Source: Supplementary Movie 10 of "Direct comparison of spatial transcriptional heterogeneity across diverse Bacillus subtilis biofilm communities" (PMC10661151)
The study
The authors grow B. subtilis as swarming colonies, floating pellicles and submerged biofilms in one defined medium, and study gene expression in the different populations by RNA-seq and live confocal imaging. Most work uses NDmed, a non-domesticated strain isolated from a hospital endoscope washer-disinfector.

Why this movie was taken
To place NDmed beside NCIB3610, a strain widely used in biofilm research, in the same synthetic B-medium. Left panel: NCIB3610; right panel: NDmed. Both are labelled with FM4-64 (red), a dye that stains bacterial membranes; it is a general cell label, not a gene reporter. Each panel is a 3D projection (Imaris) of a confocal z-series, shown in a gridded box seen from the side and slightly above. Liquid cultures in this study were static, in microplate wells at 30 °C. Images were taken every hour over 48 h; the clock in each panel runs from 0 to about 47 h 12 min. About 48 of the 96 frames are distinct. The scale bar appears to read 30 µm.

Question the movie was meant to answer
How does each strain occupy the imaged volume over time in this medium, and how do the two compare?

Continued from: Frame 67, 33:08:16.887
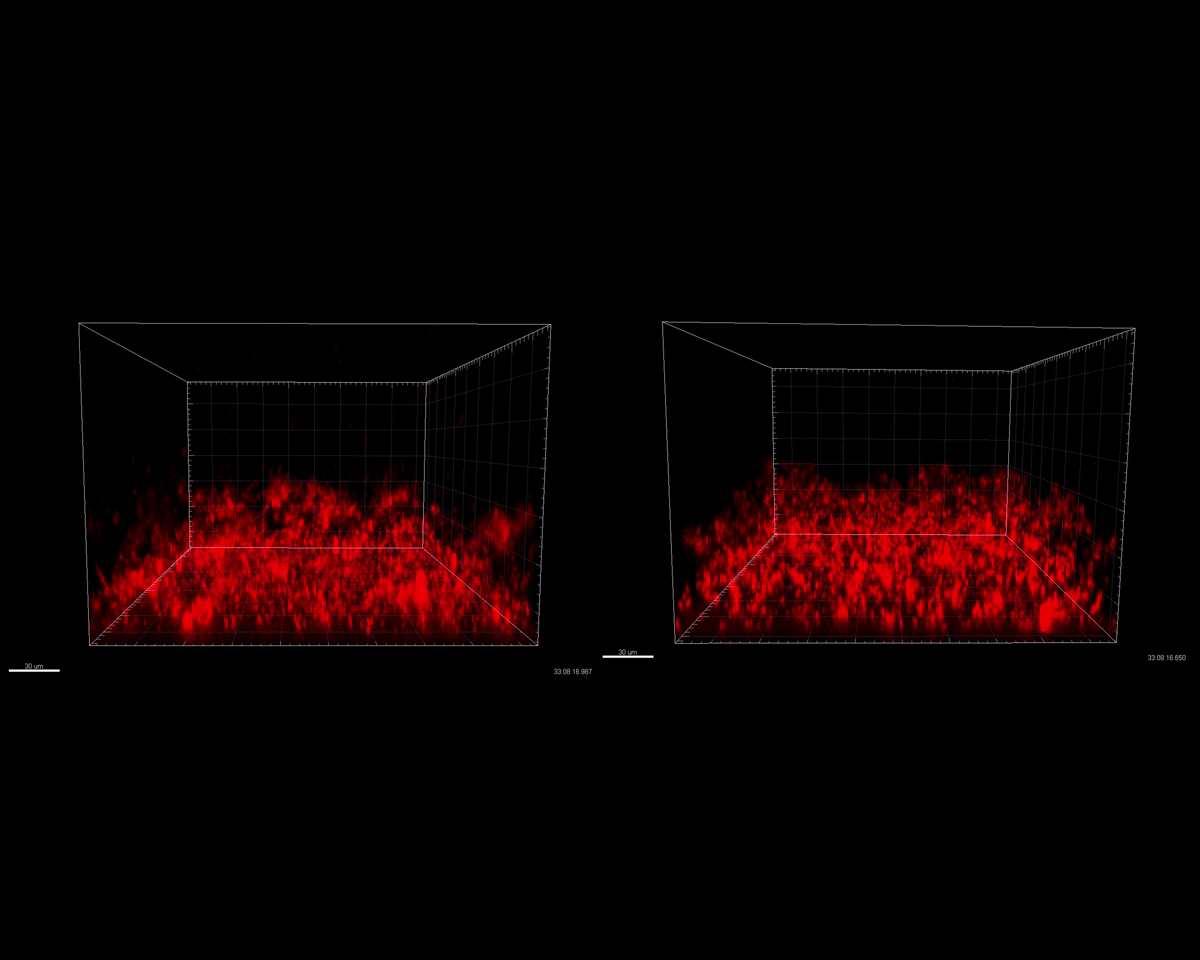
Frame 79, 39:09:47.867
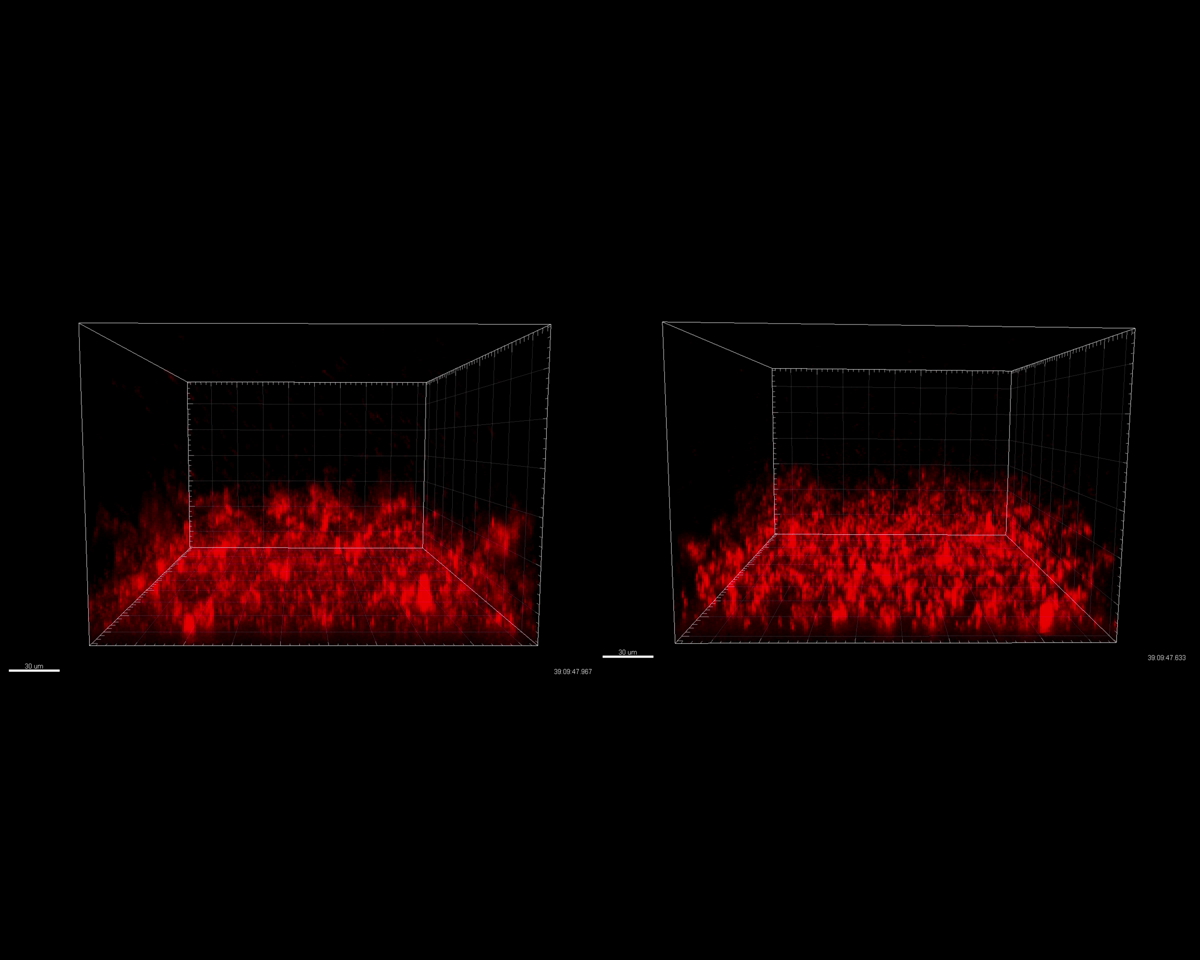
NCIB3610 stays locked in its framework while the finer material within it changes. Its crest tufts, outer clump and dense front clumps hold their positions throughout. The cover between them dims until about 35 h, then partly recovers, so that by 39 h a fine, diffuse FM4-64 signal fills many floor gaps and the faint growth along one side is fuller. The gain is only about a tenth, but irreversible bleaching alone cannot explain it.

Small cells may be settling or dividing slowly in the gaps, perhaps on nutrients from lysed neighbours. Membrane debris or better staining of existing cells could look the same. NDmed's signal also rises slightly from 35 to 37 h, and the two wells tend to brighten and dim in the same hours, so illumination or focus may account for part of it. A few faint specks return to the liquid from about 37 h, so limited exchange is possible, but there is no wholesale dispersal.

NDmed's cells keep the same height, coverage and clump positions, with only slight changes in texture. Six more hours of stability support a layer with little net growth or loss.

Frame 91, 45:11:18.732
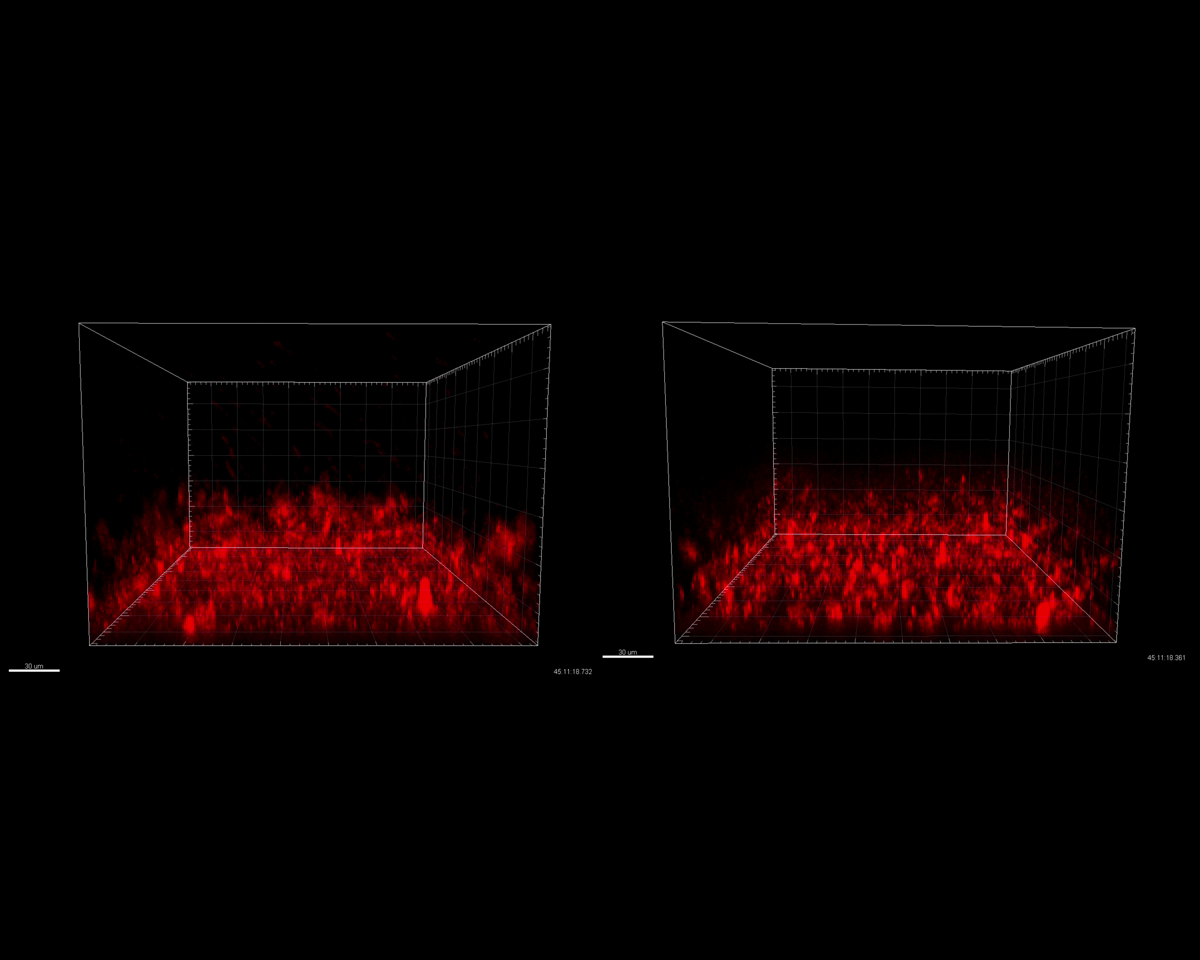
Both biofilms slowly lose stained biomass or stain, with their frameworks left in place. NDmed's large clumps keep their positions, but the finer material between them dims and opens into gaps, first in the upper part from about 41–42 h and most clearly in the last hour; about a sixth of its signal is gone by 45 h. NCIB3610 keeps its crest, outer clump and floor cover in place but also dims, by about a tenth, mostly in the same hours as NDmed. Such matched steps suggest that illumination or focus contributes to both, leaving the more open texture of NDmed's upper layer as the better sign of a biological change. Starved cells there may be lysing or leaving. Sporulation is another possibility, since mature spores should take up a membrane dye poorly; dye depletion or bleaching could also dim intact cells. A faint haze above NDmed's layer from about 44 h could be membrane debris or fast-moving cells.

Faint specks persist in the liquid above NCIB3610 throughout, with a few brighter streaks by 45 h, probably moving cells or short chains, either released or arriving from outside. With its cover intact, this is limited exchange rather than wholesale dispersal.

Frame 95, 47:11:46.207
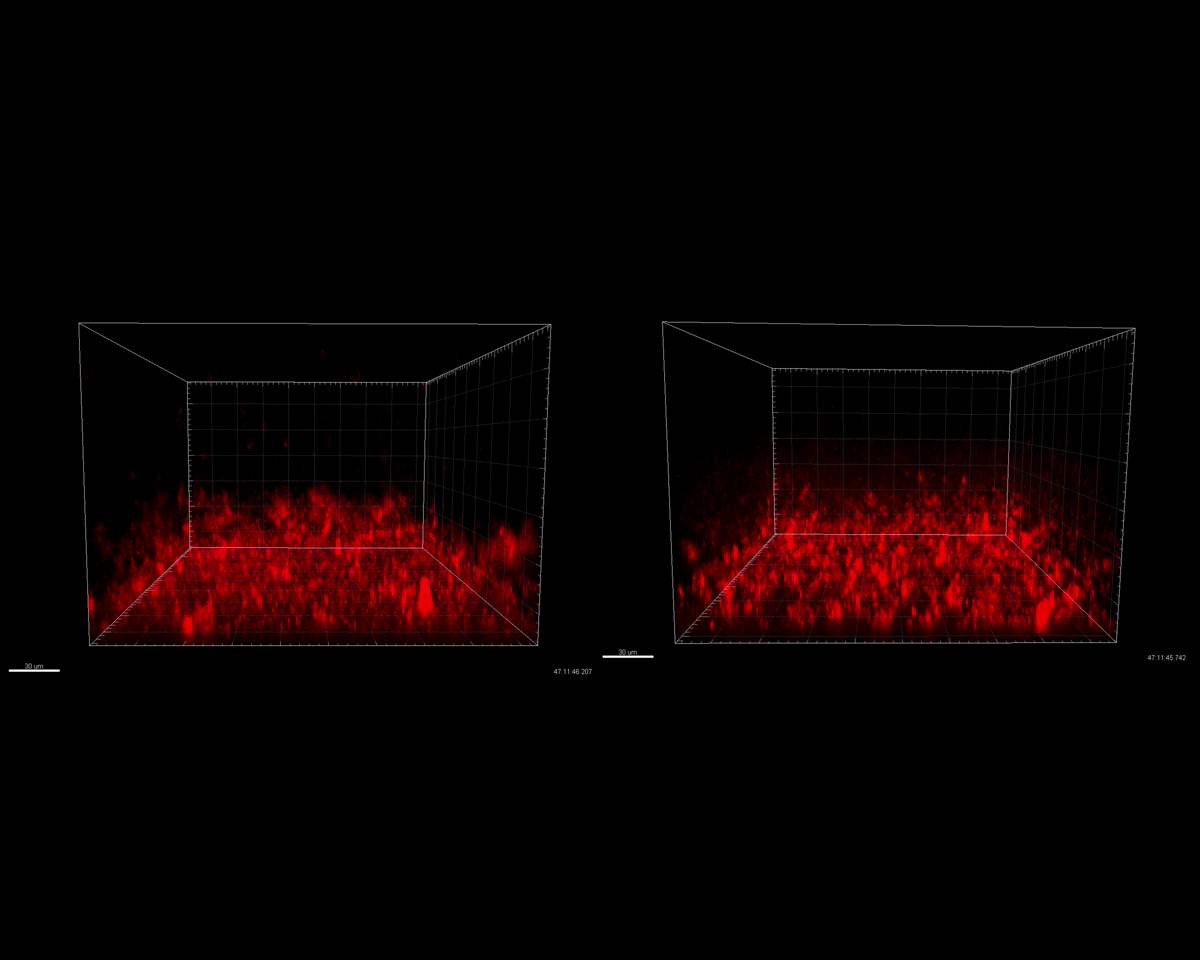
NDmed's biofilm is gaining a faint halo of stained material while its framework stays in place. The haze above the layer becomes grainier and reaches higher at 46 and 47 h, while the upper liquid stays nearly dark and NCIB3610 gains no such haze, so a general rise in background is unlikely. Membrane debris and dead cells from lysis could produce it, as could fast-moving cells blurred during the scan; in this study's separate NDmed movie with propidium iodide, dead cells do gather in the liquid above the layer, though from about 12 h. Fine signal between the clumps is no longer fading and looks slightly fuller. The large clumps persist, arguing against wholesale dispersal.

NCIB3610 keeps its crest, outer clump and floor cover, slightly dimmer, with a few weak specks still suspended above it.

The two strains thus end with similar floor-covering biofilms. NDmed filled in early and evenly from attached clusters, whereas NCIB3610 was for many hours a tall, patchy chain scaffold. Whether that scaffold itself became the later floor layer cannot be told, because the field moved on while the change occurred. Neither shows how much biomass went to the air interface.

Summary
Both *B. subtilis* strains turn scattered single cells into a floor-covering biofilm, apparently by settling, attaching, dividing and, in part, staying joined as chains. At 0 h cells are sparse, and by about 5 h long filaments, probably chains, appear in both. NDmed cells then fill in from attached clusters: by 8 h they cover most of the floor, and from about 11–15 h height and coverage nearly level off. NCIB3610 chains instead form an open scaffold in the liquid (6–8 h) that gathers into a tall fold by 13 h and is dense by 15–18 h. By 24–27 h the NCIB3610 in view is a lower, broad layer. However, both wells shift through the imaged volume by equal amounts in the same hours (about 4–9, 14–17 and 19–26 h), roughly 300 µm in all, more than the width of the field. The images therefore do not follow one patch, and the change from fold to floor layer may be partly a change of place. After 26 h the field is still and both frameworks hold, suggesting little net growth. Stained material fades in both, most in NCIB3610, without wholesale dispersal. FM4-64 shows where membranes are, so motility, matrix and sporulation states remain inferred.

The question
The movie answers the question partly. NDmed occupies the lower volume early, evenly and persistently (8, 18 and 27 h), and because several patches pass through the field this seems general in its well. NCIB3610 reaches higher but patchily through the liquid (8–18 h), and is a broad floor layer where imaged at 24–27 h. By 47 h the strains occupy a similar lower region, NDmed with an added faint haze. So both form submerged biofilms in this medium, with different early architecture. One well per strain, the moving field, unquantified projections and shared brightness changes prevent firm comparison of biomass or growth rate. In earlier work in rich medium, NDmed made somewhat more submerged biovolume than NCIB3610 at 24 h (14 against 11 µm³/µm²; PMC8003051). The air interface is not shown to be included, so pellicle formation cannot be compared.

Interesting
1. NCIB3610 is a tall chain scaffold before a broad floor layer is seen. Stronger chaining or weaker early attachment than in NDmed could explain the scaffold. I am fairly sure of the early difference, but unsure whether the scaffold sagged into the later layer or the field moved to a flatter area, and whether this is a strain trait. Replicate wells with a tracked position, *hag* and *tapA* reporters, and chaining or matrix mutants would test it.

2. The layers seem to slide, but NCIB3610 and NDmed move the same distance hour by hour, stopping together at 26 h, so plate or stage movement is by far the likelier cause. Only periods of little shift (0–4, 9–14, 17–19 and after 26 h) report local change cleanly. Beads fixed to the well floor would allow correction.

3. Signal fades in NCIB3610 until about 35 h and recovers slightly by 39 h; both strains dim again by 45 h, and only NDmed gains haze. Many steps are shared between wells, so part is probably instrumental. The NDmed haze is not shared; lysis is plausible, since a separate propidium iodide movie of NDmed shows dead cells above its layer. Constitutive GFP, a dead-cell dye, a spore reporter and unimaged, freshly stained wells would distinguish the causes.

